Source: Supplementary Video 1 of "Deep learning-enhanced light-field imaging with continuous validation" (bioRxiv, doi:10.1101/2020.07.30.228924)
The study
The authors build a microscope that records light-field images (a whole volume in one camera frame) and single light-sheet (SPIM) planes of the same sample, and use the SPIM planes to train and check a neural network, HyLFM-Net, that computes volumes from light-field images.

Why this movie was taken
To test the method on a fast-moving organ, the beating heart of a living, anaesthetised medaka hatchling (Oryzias latipes). Cardiomyocyte nuclei carry eGFP (myl7::H2B-eGFP, light-field) and mCherry (myl7::H2A-mCherry, SPIM). Top row: HyLFM-Net, first trained on arrested hearts, then refined. Bottom row: conventional iterative light-field deconvolution (LFD). Left to right: overlay of the SPIM plane with the matching reconstructed plane; projection rotated 45 degrees around y; maximum projections along z, y and x. Cyan marks the sweeping SPIM plane; magenta appears to be the reconstruction (not stated). Images at 40 Hz, 25 ms apart; printed clock 25 to 5200 ms. Scale bar length not available.

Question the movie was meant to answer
How do labelled nuclei in the beating heart appear in 3D over time in each reconstruction, and how does each compare with the SPIM plane?

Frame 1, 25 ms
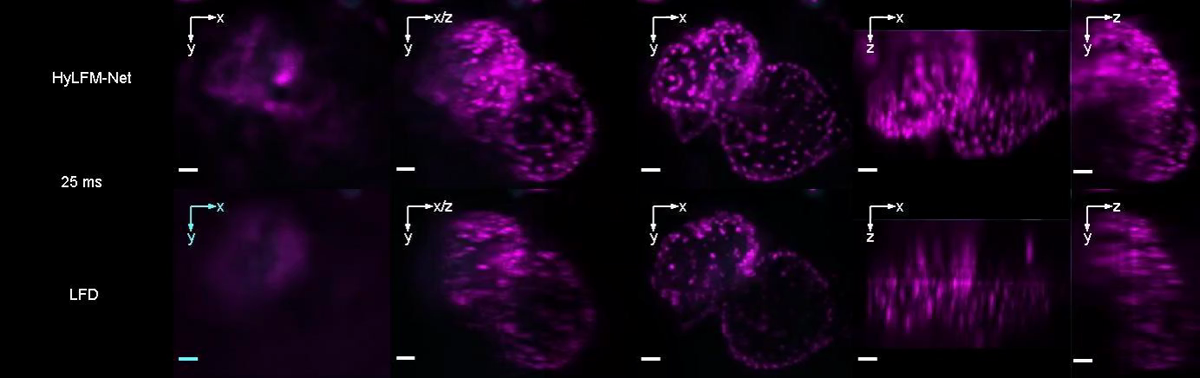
The heart of this medaka hatchling is a two-chambered pump. Blood enters the thin-walled atrium, passes through the atrioventricular canal into the more muscular ventricle and leaves toward the gills. In fish generally, a pacemaker near the atrial inlet starts each beat, conduction slows at the canal, and calcium-triggered shortening of cardiomyocytes squeezes the chambers in sequence. Because myl7 drives the histone tags only in cardiomyocytes, each dot is one muscle-cell nucleus, carried passively by its wall; blood and endocardium are unlabelled. The experiment asks whether those nuclei can be followed in 3D at 25 ms intervals, fast enough to sample phases within a beat.

Here the two chambers meet at a narrow junction, probably the canal. One is large and round, with widely spaced nuclei outlining a distended wall; the other is slightly smaller, with crowded nuclei. I take the sparse one as a filled atrium and the dense one as a ventricle near its contracted state, but a single frame cannot establish phase, and ventricular wall is denser anyway. The single-plane overlay holds reconstruction haze, with one bright patch in HyLFM-Net, and almost no SPIM signal, so it does not yet test nuclear positions. Nuclei stretched along z, especially in LFD, reflect poorer axial resolution, not cell shape.

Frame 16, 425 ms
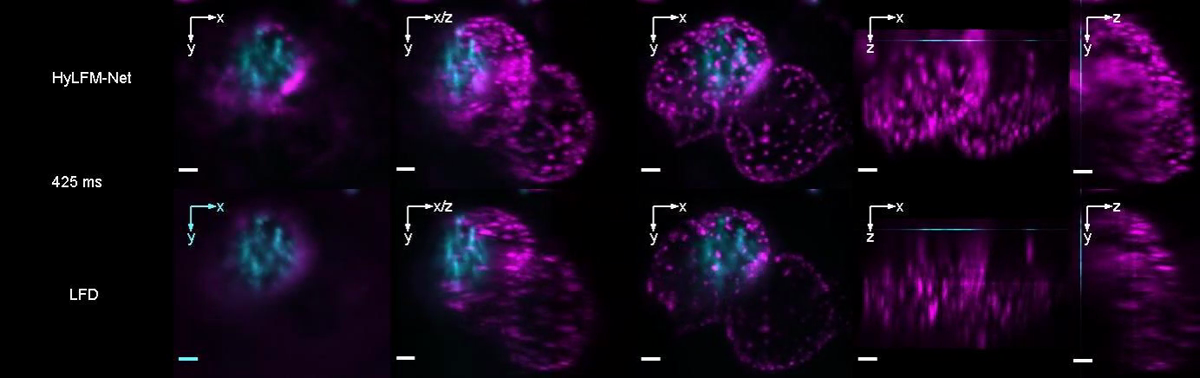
The heart has run through about one full beat, and its two chambers trade volume. By 125 ms the sparse chamber had shrunk, its nuclei drawn closer together, while the dense chamber widened. By 275-325 ms the sparse chamber had refilled and the dense one had tightened. This supports the atrium and ventricle assignment: atrial muscle probably pushes blood through the canal, then ventricular muscle ejects it as the atrium refills. Near-alternating motion alone cannot prove flow direction, since blood is unlabelled.

At 425 ms the ventricle has widened again while the atrium is still large, much as at 75 ms, so the period is roughly 350 ms (about 170 beats per minute). Ventricular relaxation may therefore begin filling before strong atrial contraction.

The SPIM plane now cuts the ventricle's shallow side and detects clustered nuclei, but neither reconstruction resolves matching nuclei there; HyLFM-Net adds a bright patch beside them that SPIM does not confirm.

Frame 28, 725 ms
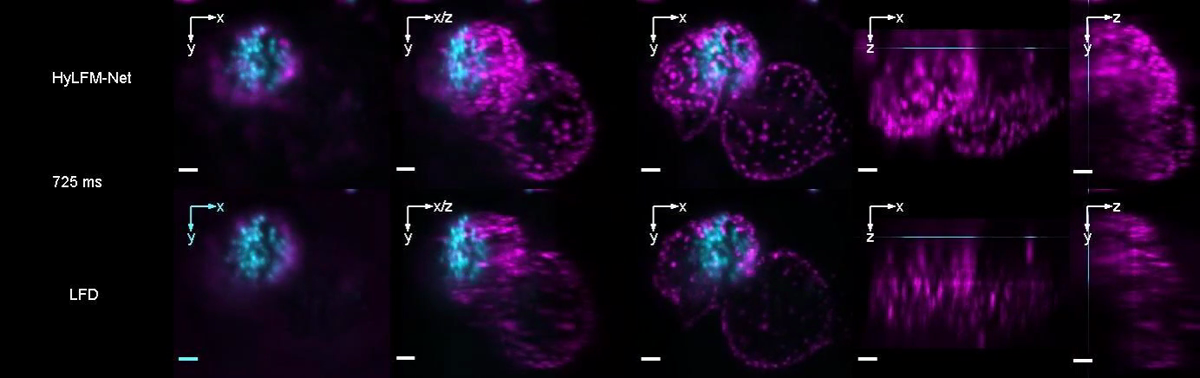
The heart goes through another atrial squeeze and ventricular ejection. By 525 ms the atrium has collapsed to a crumpled sac with crowded nuclei, while the ventricle has swollen into the space it gave up. By 625 ms the ventricle has narrowed and the atrium is round again, and by 725 ms the ventricle is still tight. Atrial refilling within 100 ms, as the ventricle shrinks, suggests that ventricular shortening helps draw blood in by pulling on the junction, though venous pressure could do it too.

The SPIM plane supports this directly for the ventricle. It cuts the distended chamber as a ring of wall around an unlabelled lumen, then finds a small disc packed with nuclei, probably because the contracted wall is now grazed near its cap. The atrium is smallest at about 150 and 525 ms and the ventricle tightest at about 350 and 700 ms, so the period stays near 350-375 ms.

Both reconstructions recover parts of the ring, but few of the packed nuclei at 725 ms.

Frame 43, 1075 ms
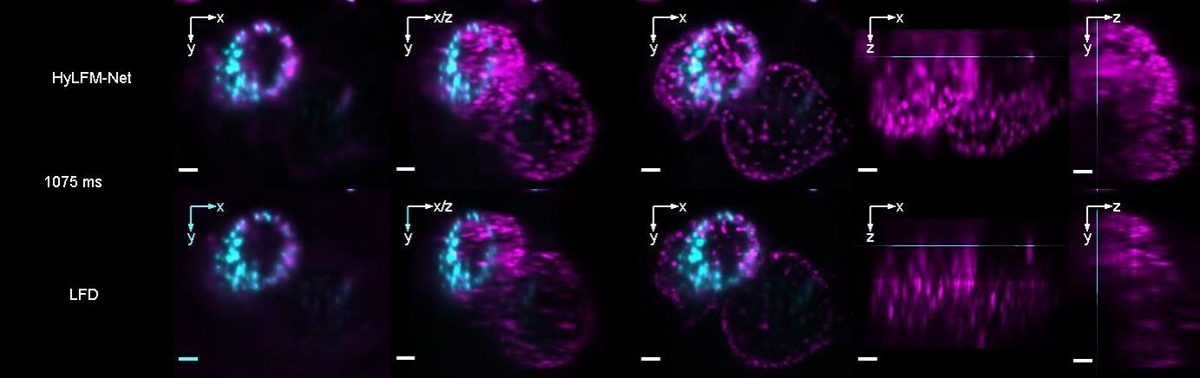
The heart completes one more cycle, from contracted ventricle back to contracted ventricle. By 775 ms the ventricle has already made nearly half of its widening while the atrium is still large, supporting early filling as ventricular muscle relaxes. Atrial shortening then crowds the atrial nuclei by 825 ms and collapses the sac by 875 ms, when the ventricular ring is widest. Atrial collapses at about 150, 525 and 875 ms put the period near 360 ms.

Atrial refilling and ventricular shortening then run together. By 925 ms the atrium has regained about half of its lost outline, and the ventricle has made about 40% of its narrowing, with its free wall, away from the atrium, already moving inward. This fits the idea that ventricular shortening pulls the shared junction and stretches the atrium, but venous inflow and atrial wall recoil could act at the same moment, and outlines are not volumes.

By 1075 ms, SPIM, now cutting deeper, shows the contracted ventricle as a tight ring around a small lumen, supporting the grazed-cap explanation for 725 ms. Both reconstructions match some nuclei at the top and on the atrium-facing wall, but mostly miss the crowded opposite wall.

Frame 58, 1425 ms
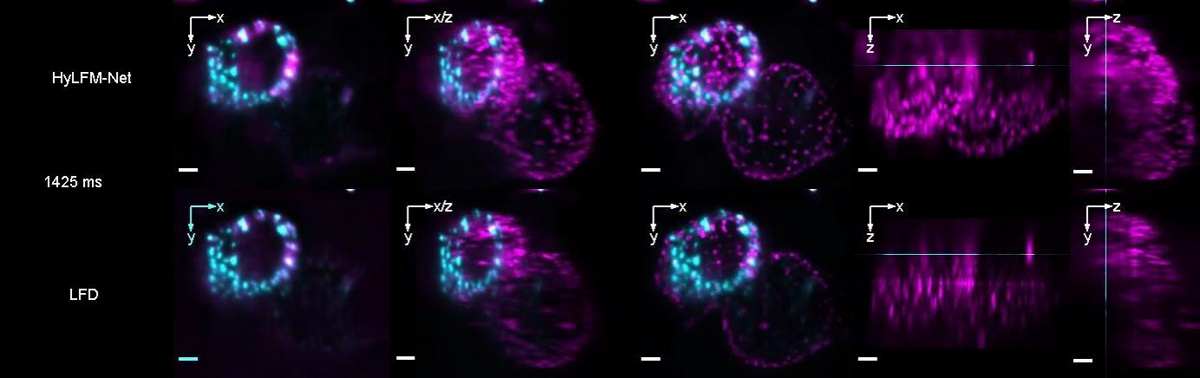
The heart completes another cycle, returning to a contracted ventricle about 350 ms later. The ventricle has already widened by 1125 ms with the atrium still full. By 1225 ms the atrium has collapsed and the ventricle is at its widest. By 1325 ms each chamber is about 70% of the way back, the atrium toward full and the ventricle toward tight, and both finish more slowly toward 1425 ms. The two movements therefore stay matched, as expected if the chambers share a junction that moves with each beat.

SPIM now shows how the wall changes: on the side away from the atrium, nuclei lie nearly single file at full stretch, then form a band several nuclei deep. Cardiomyocytes keep their volume, so they thicken as they shorten, which would crowd nuclei this way. Obliquely cut wall or infolding trabeculae could add to it.

Both reconstructions match several nuclei along the top and atrium-facing wall, but hardly resolve this band. On the atrium-facing wall SPIM separates individual nuclei at 1425 ms, where HyLFM-Net merges them into one bright patch.

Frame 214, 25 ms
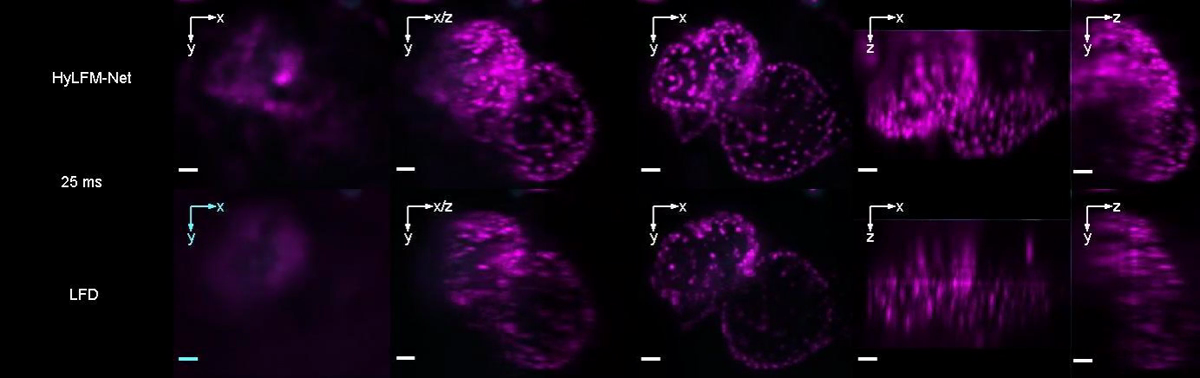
The clock has reset, so this is the opening heart replayed more slowly, not a later physiological state. Before the reset, the heart kept its alternating beat without a missed cycle: between 1425 ms and the reset the atrium collapsed eleven times, about 357 ms apart, the last three at about 4425, 4775 and 5150 ms, each beside a wide ventricle.

At mid-depth the SPIM plane cut both chambers and the canal together. Their lumens joined through a gap between a thick knot of muscle nuclei and the opposite wall. The gap was wide as the atrium emptied (2950-3000 ms) and about a third narrower with the ventricle tight (3200 ms), so ventricular muscle probably helps constrict the canal, though the plane was also moving. Muscle did not close it in these planes; valve tissue is unlabelled, so closure cannot be judged. In developing medaka, some backflow through the canal has been measured [PMC11346936].

Deeper, at 3925 ms, the full atrium formed an almost single-file ring of nuclei beside a small ventricular section packed with nuclei. This supports the thin-walled atrium assignment; such a wall probably stretches easily. The ring was smaller at 4425 ms, probably through contraction plus a deeper cut.

Both reconstructions matched SPIM well at mid-depth; in the deep atrium HyLFM-Net was clearly the cleaner. At 25 ms, its bright ventricular-side patch has no SPIM counterpart.

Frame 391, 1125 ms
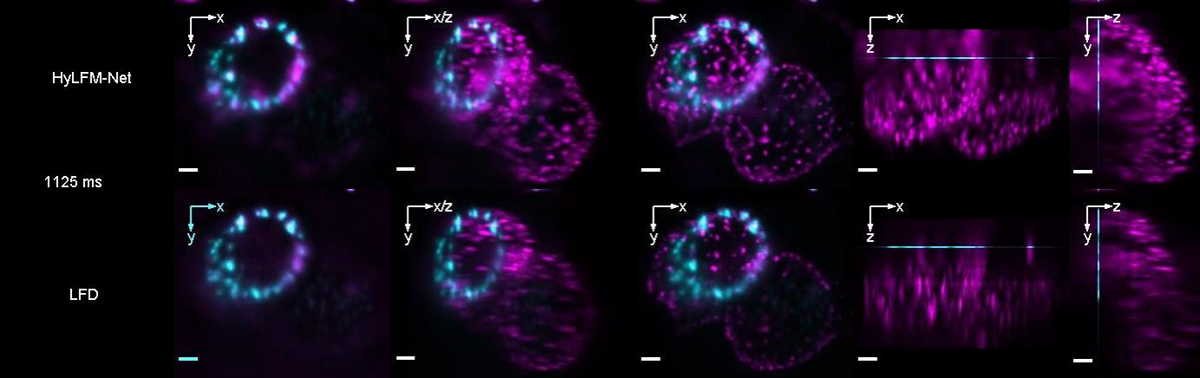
The heart repeats the beat already described, since this is the replayed recording, but closer timing shows how each chamber shares the cycle. The ventricle relaxes over several intervals, at about the same peak speed as it contracts. From its tightest state at 725 ms its outline is nearly half widened by 775 ms, almost fully by 825 ms and widest at 850-875 ms. It then narrows quickly to about 950 ms and more slowly to 1075 ms, and by 1100 ms it is opening again, with its nuclei spreading along the wall by 1125 ms. The slowly sweeping plane cannot explain these reversals. Calcium removal and elastic recoil could drive the opening, but neither is labelled.

Much of this widening comes while the atrium is still large: at 775 ms the atrium has shrunk little, and it collapses only by 875 ms. Atrial contraction probably tops up an early filling phase, though blood remains unseen. The atrium is still small at 900 ms but round by 950 ms, while the ventricle makes over half of its narrowing, so the two changes go together. The matching states at 775 and 1125 ms favour a period of about 350 ms.

HyLFM-Net agrees with SPIM mainly along the top and atrium-facing wall; neither reconstruction recovers the opposite wall well.

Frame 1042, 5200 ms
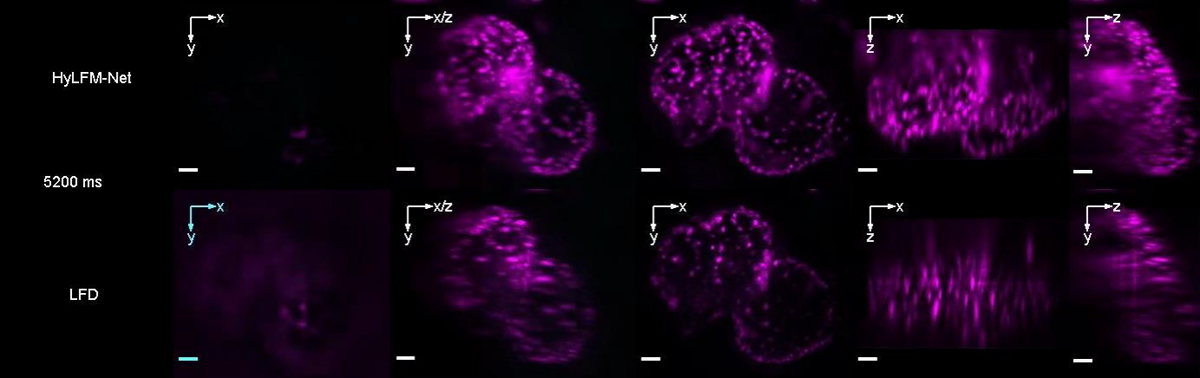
The heart ends the recording still beating, well into another ventricular contraction. The atrium, smallest at about 5150 ms, has regained about half of its lost outline, with nuclei spaced along its wall. Over the same 50 ms the ventricle has made about half of its narrowing, and its free wall, away from the atrium, has clearly moved inward. Atrial refilling and ventricular shortening are therefore simultaneous again. This fits a ventricular pull on the shared junction, but venous inflow and recoil of the thin atrial wall cannot be separated from it, because blood is unlabelled. The state resembles 925 ms, which fits 12 cycles of about 356 ms; the beats between are evenly spaced, so the rhythm is steady, near 169 beats per minute. That is close to the 175 reported for unanaesthetised medaka around hatching at 28 °C [PMC7005164], so I see no clear slowing by the anaesthetic, though temperature here is unknown.

The SPIM plane now finds no cardiomyocyte nuclei, probably because it has swept past the deep edge of the muscle. This is not loss of tissue, since both projections still show both chambers. HyLFM-Net resolves the atrial wall around its unlabelled lumen better than LFD, but SPIM cannot check it here.

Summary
This medaka heart is a two-chamber pump: a thin-walled atrium feeds a more muscular ventricle, and wall shortening carries the labelled cardiomyocyte nuclei with it. The chambers alternated throughout the 5.2 s recording. The atrium collapsed as the ventricle reached full width (about 150, 525, 875 and 1225 ms, and still at 4425, 4775 and 5150 ms). It then rounded out while the ventricle narrowed to its tightest state (about 350, 700, 1050-1075 and 1425 ms). The period was steady at about 356 ms, or 169 beats per minute, close to the 175 reported for unanaesthetised medaka around hatching [PMC7005164].

The ventricle began opening by 1100 ms and was two-fifths widened by 1125 ms, before the atrium collapsed, so filling probably has an early passive phase followed by an atrial top-up. Blood and calcium were unlabelled, so flow direction and excitation are inferred. SPIM showed dense ventricular wall (725, 1425 ms), both chambers joined through the canal (2975 ms) and an almost single-file atrial wall (3925 ms). At 5200 ms the heart was still beating, in mid ventricular contraction.

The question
The movie answers this partly. HyLFM-Net shows nuclei as mostly discrete spots outlining both chambers and moving with each beat. LFD shows the same beat, but with fewer distinct, more axially stretched nuclei (25, 5200 ms).

Agreement with SPIM depends on place and depth. Near the shallow ventricle, both miss most packed nuclei (725 ms), neither is clearly better, and HyLFM-Net's bright patch at 25 ms lacks SPIM support. At 1425 ms both match the top and atrium-facing wall better than the crowded opposite wall. Both do well at mid-depth, where thin walls are cut cleanly (2975 ms). HyLFM-Net's advantage is modest at 3925 ms, where LFD is hazier, and clearest in the deep atrium (4475 ms). SPIM tests one plane per instant and finds no nuclei at 5200 ms; no accuracy score is shown.

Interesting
First, the ventricle is half widened about 33 ms before the atrium is half collapsed (775, 1125 ms). This could be passive filling by recoil and atrial pressure before atrial contraction adds more. I am fairly sure of the timing, not the cause. Calcium imaging with tracked blood cells, and silencing atrial contraction, would test it.

Second, atrial refilling and ventricular narrowing keep step: their half-way points agree within about 5 ms, and the ventricular free wall is already moving inward (925, 5200 ms). A contracting ventricle may pull the junction and stretch the atrium, but venous inflow could act at the same time. My confidence is moderate, because outlines share that junction and volumes were not measured. Weakening ventricular contraction while tracking both volumes would separate these sources.

Third, ventricular nuclei away from the atrium change from nearly single file to a deep band during contraction (1225–1425 ms), while the top stays thinner. This could mean regional thickening or infolding trabeculae. Confidence is low, since the moving plane may cut that wall obliquely. Membrane-labelled muscle imaged at a fixed plane, and trabeculae-deficient mutants, would test it.

